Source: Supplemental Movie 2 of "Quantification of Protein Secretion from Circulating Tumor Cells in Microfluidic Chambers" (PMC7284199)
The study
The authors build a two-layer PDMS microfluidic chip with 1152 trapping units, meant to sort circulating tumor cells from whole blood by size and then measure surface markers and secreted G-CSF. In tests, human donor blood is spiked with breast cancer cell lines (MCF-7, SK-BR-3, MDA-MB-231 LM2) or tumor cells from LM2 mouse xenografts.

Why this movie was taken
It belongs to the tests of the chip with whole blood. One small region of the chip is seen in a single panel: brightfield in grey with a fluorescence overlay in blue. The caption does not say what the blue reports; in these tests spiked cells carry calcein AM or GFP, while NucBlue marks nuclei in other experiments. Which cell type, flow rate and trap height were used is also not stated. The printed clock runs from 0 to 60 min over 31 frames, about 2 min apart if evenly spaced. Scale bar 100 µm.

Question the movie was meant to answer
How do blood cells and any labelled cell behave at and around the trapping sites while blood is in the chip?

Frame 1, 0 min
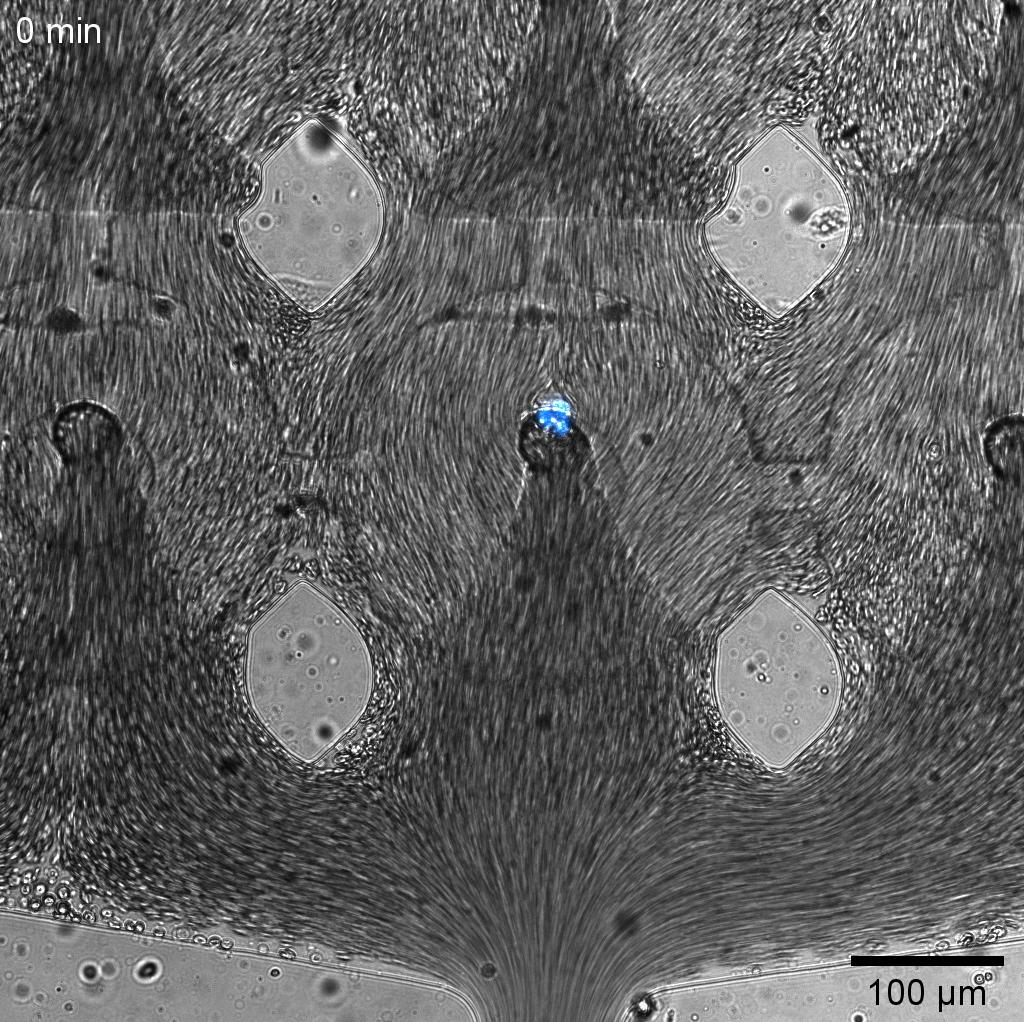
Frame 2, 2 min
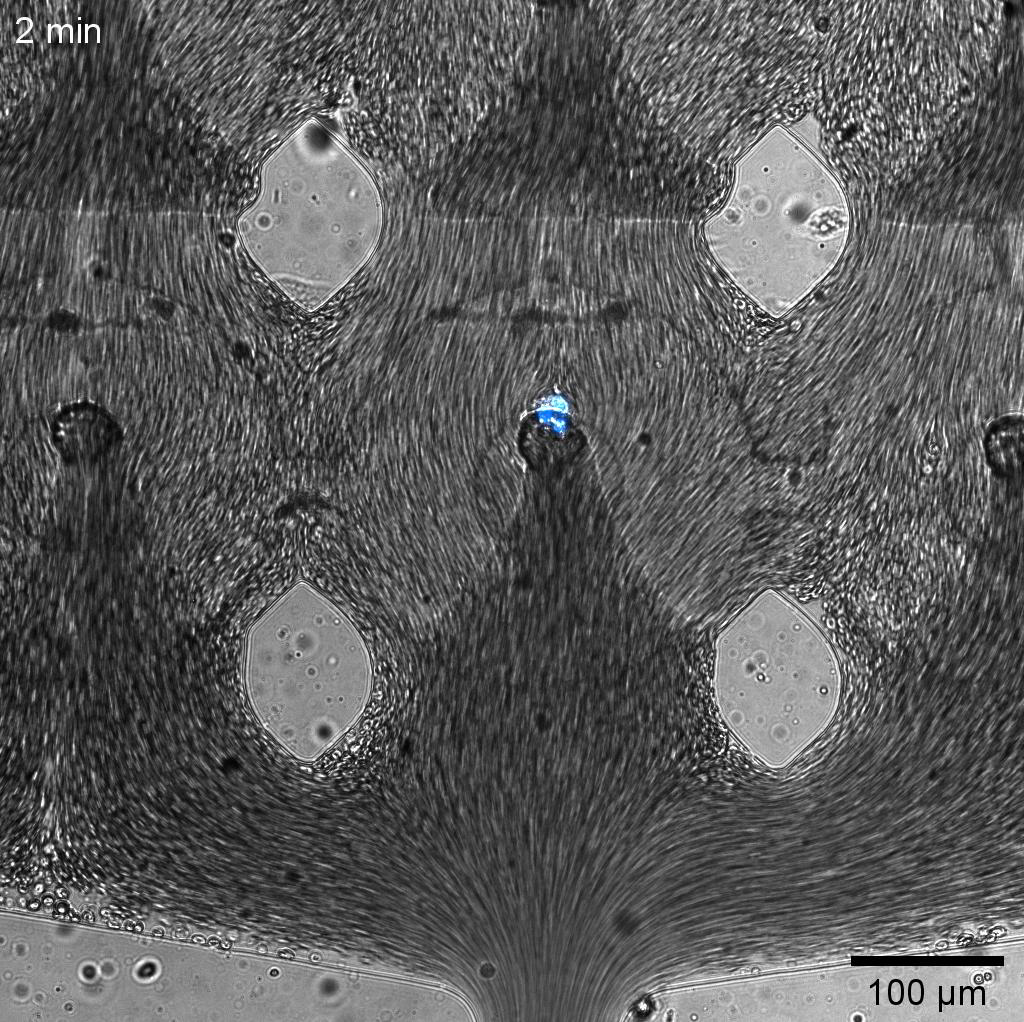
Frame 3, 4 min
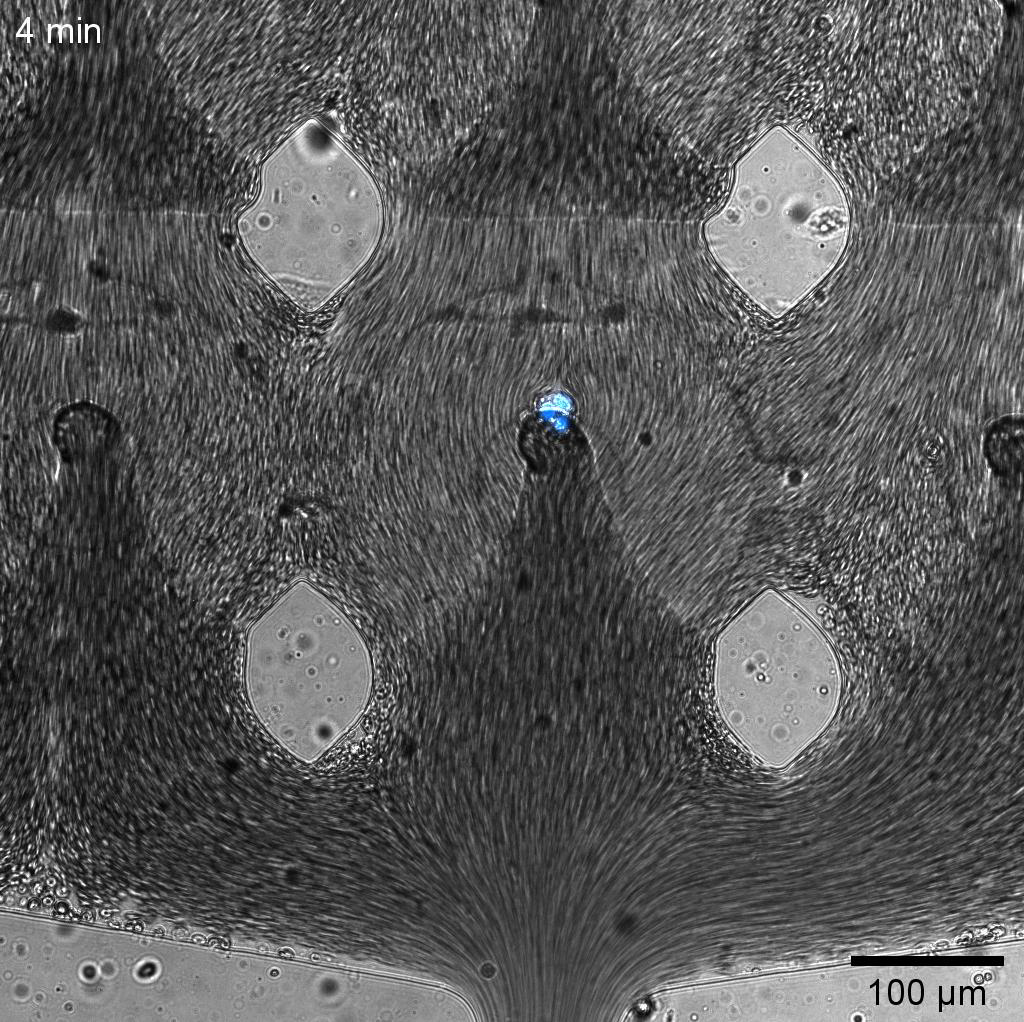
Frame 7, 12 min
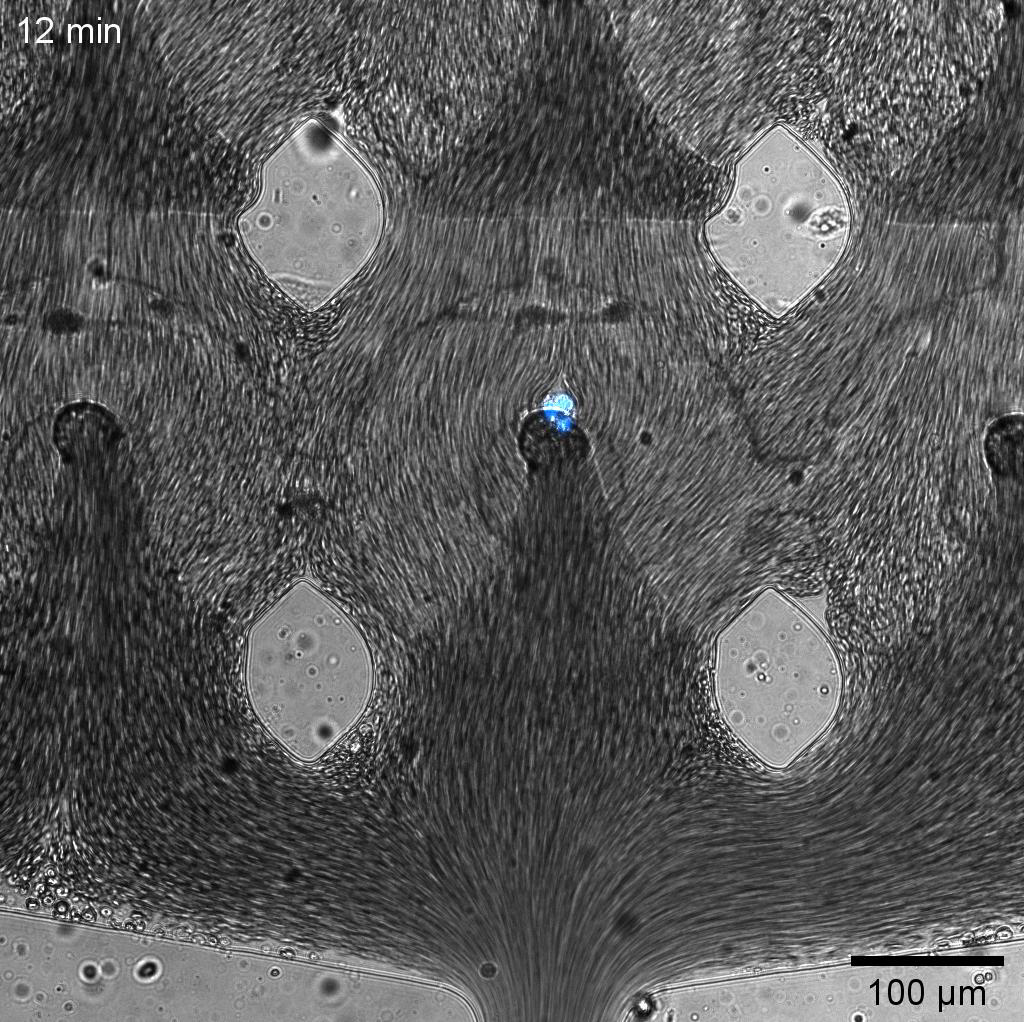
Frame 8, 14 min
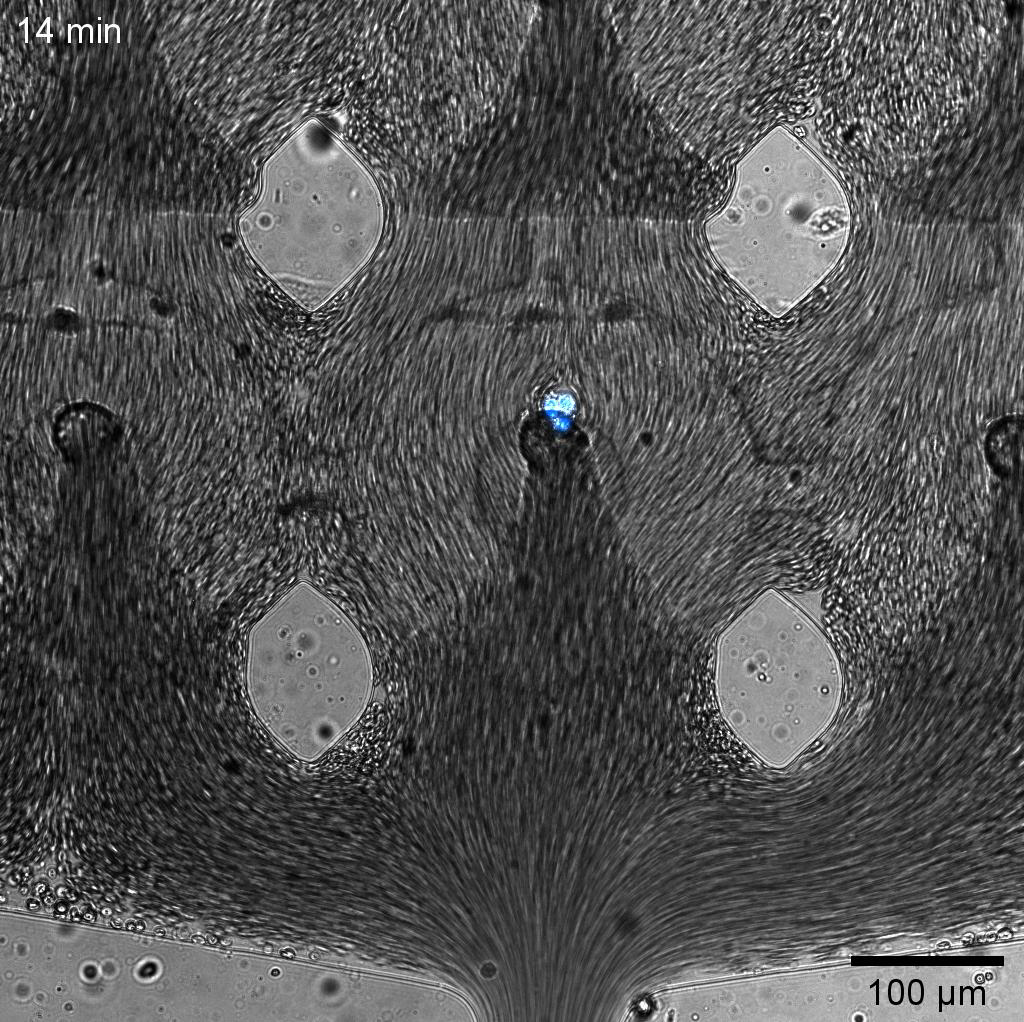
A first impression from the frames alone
Captured object leaks through the trap in steps and pauses over about 40 min before release. In the frames, the labelled object's share on the funnel side falls from about three-quarters at 0 min to about 30% at 40 min (areas estimated in the notes). It creeps early, holds from about 4 to 14 min, takes a clear step by 16 min, holds again to about 32 min, then creeps late. At 42 min the rim is bare and a labelled object lies about 75 µm downstream. Known background: viscoelastic cells under a pressure drop creep through a gap, and a stiff nucleus can be rate-limiting. Inference: the pauses are successive stiff parts (nucleus, nuclear lobes or individual cells of a cluster) meeting the rim. Capture here would then be a matter of dwell time, not of a size threshold, which affects an assay that must hold the cell through washing and incubation. It is one object, so no rate follows.

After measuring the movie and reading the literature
A trapped tumour-cell cluster leaks out lobe by lobe
In one movie, one labelled clump of tumour cells stays caught at the lip of a blood-filtering trap for 40 minutes on the printed clock, slips over it in two quick phases with pauses between, and is then carried away.

The chip traps tumour cells where a deep funnel meets a shallow gap. Here one labelled object is caught on that lip from the first frame, and the question is whether it leaks through in steps. The evidence is one object in one movie. Faster imaging, nuclear and membrane labels and a pressure record would be needed to test why it pauses, and none exists here.

The movement is real. After drift correction, the share of labelled area in the funnel falls from 0.68 to 0.50 in 4 min, stays near 0.5, rising slightly to 0.55 at 10 min, falls to 0.32 by 20 min, stays at 0.32-0.34 to 34 min, and slides to 0.26 at 40 min. The largest mid-movie drop, 0.10 between 14 and 16 min, is 5.6 times the plateau noise, and a smooth decay fits worse. Less tidily, the fall began at 10 min and lasted to 20, the plateaus were picked after seeing the data, and focus shifts at 40 min. Drift is too small to explain it.

The main drop has a visible cause. At 14 min one round lobe is through, one straddles the lip and one is in the funnel; at 16 min two lie downstream. The last lobe then holds. That lobes are cells is inferred, with support from the supplement, which calls this a cluster. Nothing points to a nucleus. Rotation may contribute, since the area hardly changes.

At 42 min the trap is empty and an object of the same labelled area lies 77 µm downstream. It is probably the same one, although its lobes are less equal and its granular clump now lies on the other side, so it would have tumbled.

The outcome is already in the paper: its supplement titles the movie 'Failed capture of a CTC cluster at a flow rate of 100 µL min-1', five times the recommended rate, and Figure 2c shows capture falling with flow. Dwell and order of passage are not reported in what I read. The lateness could matter, because capture was scored on 0.1 or 1 mL of blood while a patient sample takes 325 min. But the printed clock implies 6 mL of blood at this rate, so the minutes rest on the clock.

Single cells passing similar gaps over minutes to hours are known, as are clusters passing by unfolding. In Movie 3 one two-lobed object stays put, at unknown flow and duration. This is one new case of a known behaviour; it does not show that capture is dwell time and not size.

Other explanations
Rivals for the passage (with the best reading these sum to about 100%):
1. Single large cell creeping (15%). For: 480-530 µm² would fit one flattened large cell. Against: separate round lobes, caption says cluster, smooth decay fits worse.
2. Rotation or re-seating of the clump on the lip (15%, may also contribute). For: the share rises at 4-10 min, the centroid shifts about 6 px sideways, and projected area barely grows as material enters the shallow side. Against: net movement is downstream.
3. Focus, drift or threshold artefact (under 3%). Against: drift correction, two thresholds, lobe seen directly.
Separate questions:
4. The object at 42 min is unrelated (about 5%). For: unequal lobes, and the unlabelled granular clump lies on its upstream side at 42 min but on the downstream side while trapped, so it must have tumbled. Against: labelled area within 2% of the 40 min value, a granular clump in both, no other labelled object in the movie.
5. A flow or pressure disturbance triggered the release (10-15%). For: focus shift at 40 min. Against: streak length unchanged.
6. The printed clock is wrong or the flow differed (cannot tell). 60 min at 100 µL/min needs 6 mL of blood; spiked tests used 0.1 or 1 mL. Also, catching a freely carried object 77 µm downstream in a 2 min series is unlikely unless it lodged briefly (inference). Texture memory in slow regions did not settle it.

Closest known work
Nearest opened: PMC7284199 (source), which captions this very event as failed capture of a cluster. Left as new: only its time course and the lobe-by-lobe order, n = 1.
PMC9072532 (opened): single MCF-7 cells in 7.5 x 6 µm channels under constant pressure for 4 h; passage over minutes to hours, some non-linear, residual fraction falling. Same: slow time-dependent passage at a similar gap. Differs: single cells, long channels, clusters filtered out, no blood.
PMC13197843 (opened): states that clusters of over 20 cells pass linear constrictions by unfolding into single-file chains, citing Au et al. 2016 (PMC4983862, not opened). Same: rearranging cell by cell. Differs: capillary models, not a shallow step in whole blood.
PMC5428045 (opened): slit filter; high flow releases trapped cells or lets them squeeze out. Differs: no time course of a cluster.

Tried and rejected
Overlay intensity (B-R) as a volume measure: clips where brightfield is bright. Flow change as cause of the main drop: streak length shows no trend. Brightfield-to-fluorescence lag at 42 min as a speed gauge: no clear lag for the main lobe, while one small lobe does not match a brightfield body, so inconclusive. Texture memory to test the clock: corner texture decorrelates over about 5 frames, most other regions within one; inconclusive. Searches for a time course of cluster loss from such traps found none, within titles and abstracts of open papers only.

